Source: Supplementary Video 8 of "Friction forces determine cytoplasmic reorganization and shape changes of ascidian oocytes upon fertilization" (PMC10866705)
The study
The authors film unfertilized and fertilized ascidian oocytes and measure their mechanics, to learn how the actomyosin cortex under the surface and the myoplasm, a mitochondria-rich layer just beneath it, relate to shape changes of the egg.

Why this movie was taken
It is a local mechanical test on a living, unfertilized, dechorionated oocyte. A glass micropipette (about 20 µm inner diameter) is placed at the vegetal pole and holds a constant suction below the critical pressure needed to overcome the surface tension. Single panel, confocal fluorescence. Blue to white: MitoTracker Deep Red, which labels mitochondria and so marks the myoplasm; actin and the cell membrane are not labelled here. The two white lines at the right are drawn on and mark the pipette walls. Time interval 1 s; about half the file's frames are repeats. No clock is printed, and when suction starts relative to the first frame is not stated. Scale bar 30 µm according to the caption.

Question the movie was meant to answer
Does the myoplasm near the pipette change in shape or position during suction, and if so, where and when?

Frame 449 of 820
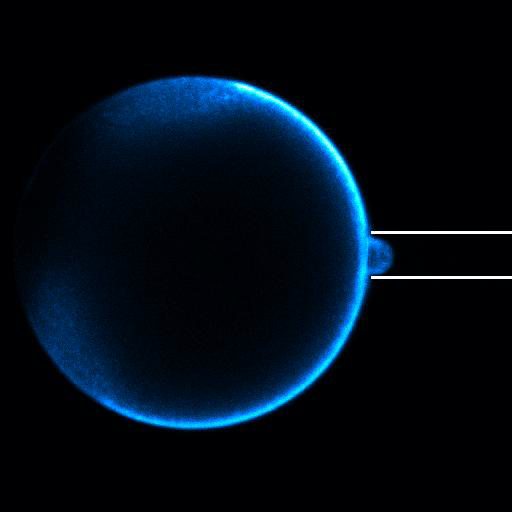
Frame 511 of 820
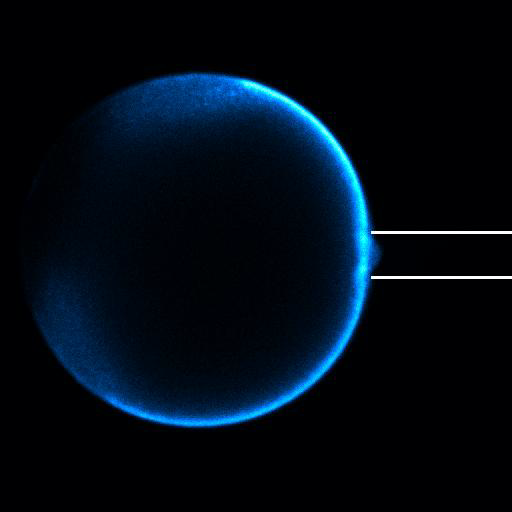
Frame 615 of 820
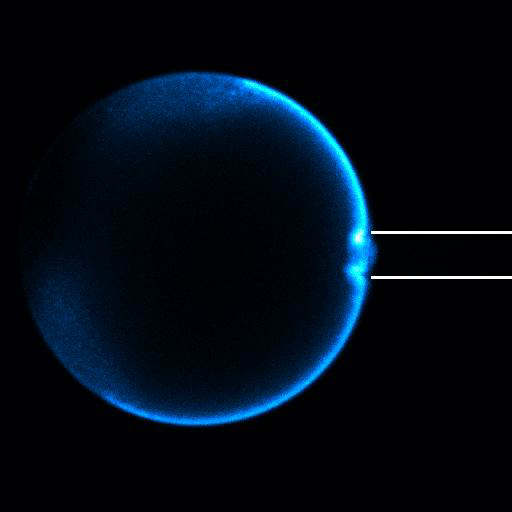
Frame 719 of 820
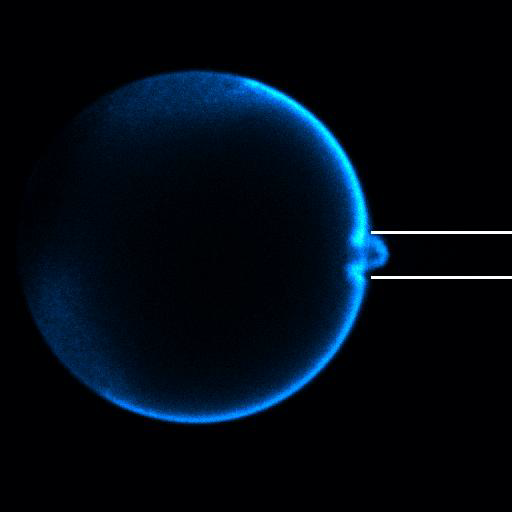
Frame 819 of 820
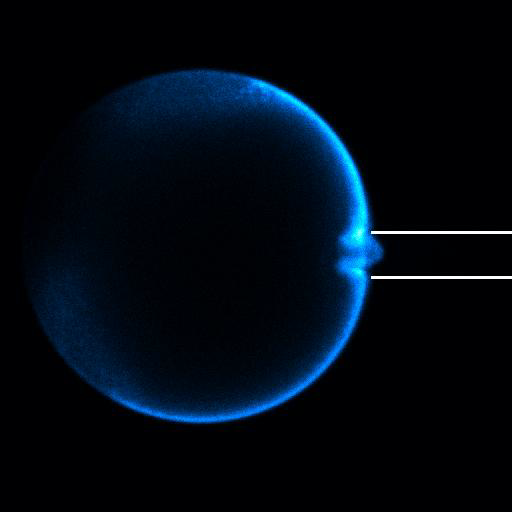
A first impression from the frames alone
The myoplasm folds inward when the surface withdraws, not when it is pulled. Frames: during the first pull the main layer stays nearly straight across the mouth. Knots appear only as the cap recoils (frame 511) and grow into inward folds by 615, deepest at 795 to 819, while the layer beyond the mouth stays smooth. Inference: this is the sign expected for compressive buckling of a layer attached to a shortening cortex, produced here locally in an unfertilized egg. Folding confined to the mouth means the layer there was either weakened by stretching or compressed most.

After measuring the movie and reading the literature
Egg layer folds when suction bulge shrinks back
In one unfertilized sea squirt egg held by suction, the mitochondria-rich layer under the surface stayed smooth for about seven minutes while a bulge was drawn into the pipette, and folded inward in both of two episodes when the bulge shrank back, as the neighbouring layer closed in on the pipette mouth.

Limits first: this is one egg in one optical plane, with no actin label, membrane label or pressure record. It shows when the layer folds, not what drives it.

In the unfertilized ascidian egg the myoplasm lies as a solid-like layer beneath the vegetal cortex. The paper applied gentle suction here and reports that the layer buckled beside the pipette, because cortex flowing inward compressed it by friction. The first reader noticed that the folds come when the bulge withdraws.

That timing holds. In the first pull the bulge grows to 21 px (about 9.5 µm) by frame 461, while the layer's inner edge stays within noise. As the bulge retreats, knots appear by 501 and folds reach 7-8 px at 605. A second pull brings no growth and slight relaxation; a second withdrawal adds 6.3 px at both sites. So folds grow in 2 of 2 withdrawals and 0 of 2 pulls. Fake mouths on the rim show no comparable change.

Texture in the flanking layer supports compression. It converges on the mouth by 3.3° and 4.3° in the two withdrawals, against about 0.7° in the second half of the first pull and in the second. A known shift is recovered, and an error in the egg's centre would give the opposite sign. Convergence, not pulling, accompanies folding. Its cause is untested: elastic recoil, active contraction and altered suction all remain.

Several measurements go against a simple reading. Folding lags withdrawal by 20-50 frames, and about 40% of the first fold forms after the bulge is flush, while the second bulge is starting. Slow convergence, about 1.2°, precedes any fold, so inflow may preload the layer. Returning bulge contents account for much of the brightening, and total signal at the mouth keeps rising in the second pull. Convergence extends to 65° from the pipette, so a broad contraction is possible. The knots sit at the bulge's shoulders, so their spacing says little about an intrinsic wavelength. No thinning precedes folding.

Fig. 5f shows 0, 8 and 12 min, matching by eye frames near 480 and 719. If so, its folded picture is the second bulge and the withdrawal is left out. Methods give 4-10 min of suction, compatible with a release near 461, but mention no second pull.

Folding as the vegetal cortex shortens is already the paper's theme in fertilized eggs, and wrinkling in retracting blebs is predicted. New here is the order of events in this egg. It does not refute friction, but inflow alone did not fold the layer during seven minutes of pulling. Pressure logs, actin label, volumes and more eggs are needed.

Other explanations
1. Authors' reading, friction from cortical flow INTO the pipette. For: actin and myosin II rise in the cap over 4 min in their other eggs; slow convergence, ~1.2° over 125-455, during the first pull, so preloading is possible. Against: no folds in ~430 frames of pull; convergence is far faster in withdrawal. As sole, immediate cause, 10%. Friction from flow during withdrawal would be a form of the best explanation.
2. Passive repacking of bulge contents. For: to 601 the mouth gained 0.32 and the cap lost 0.27; knots lie at its shoulders. Against: flank layer also moves in; mouth plus margins gained 0.42 (not linearized). Sole cause 10%; a contribution is likely.
3. Broad vegetal contraction or activation, as in fertilized or ionomycin-treated eggs. For: convergence reaches the 40-65° sectors (2.2 and 3.6°); the far-side texture moves 4.6 then 6.9 px toward the pipette. Against: two cycles, smooth flanks, no contraction pole seen. As the driver of convergence it is compatible with the best explanation; as a separate account without local withdrawal, 10%.
4. Focus, tilt or pipette movement: the egg centre shifts ~3-4 px toward the pipette and the pipette itself is not visible. Against: centre error gives the opposite sign, flanks stay sharp. 5%.

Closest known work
PMC10866705 (opened, source; nearest known): same folds and assay, and folding as the vegetal cortex shortens after fertilization. Left as new: in the published movie's egg the folds and most of the convergence belong to withdrawal, not inflow.
PMC4632591 (opened, passages): model of bleb retraction predicting membrane wrinkles when cortex shrinks faster than membrane. Same sign; different layer, no suction.
PMC8884010 (not opened, search result only): actin-dependent myoplasm relocation in ascidians.
Searches gave no paper on a subcortical layer folding as a suction bulge withdraws; they cover titles and abstracts only.

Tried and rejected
Saturation, bleaching, drift and repeats as the cause of the timing: not supported. Folding in step with withdrawal: no, it lags. Intrinsic buckling wavelength: not supported, spacing matches the cap base. Layer thinning before folding: not seen. First rim-drift measure rounded slow drift to zero and was replaced by a subpixel one at 25- and 50-frame steps (whose last lines crashed) with controls. The rim kymograph's bright-boundary shift in the first pull is confounded by saturation and not used. Far-edge gradient jumped to 196 px and was dropped. The top-patch x shift is insensitive along the edge. Intensities are not linearized.

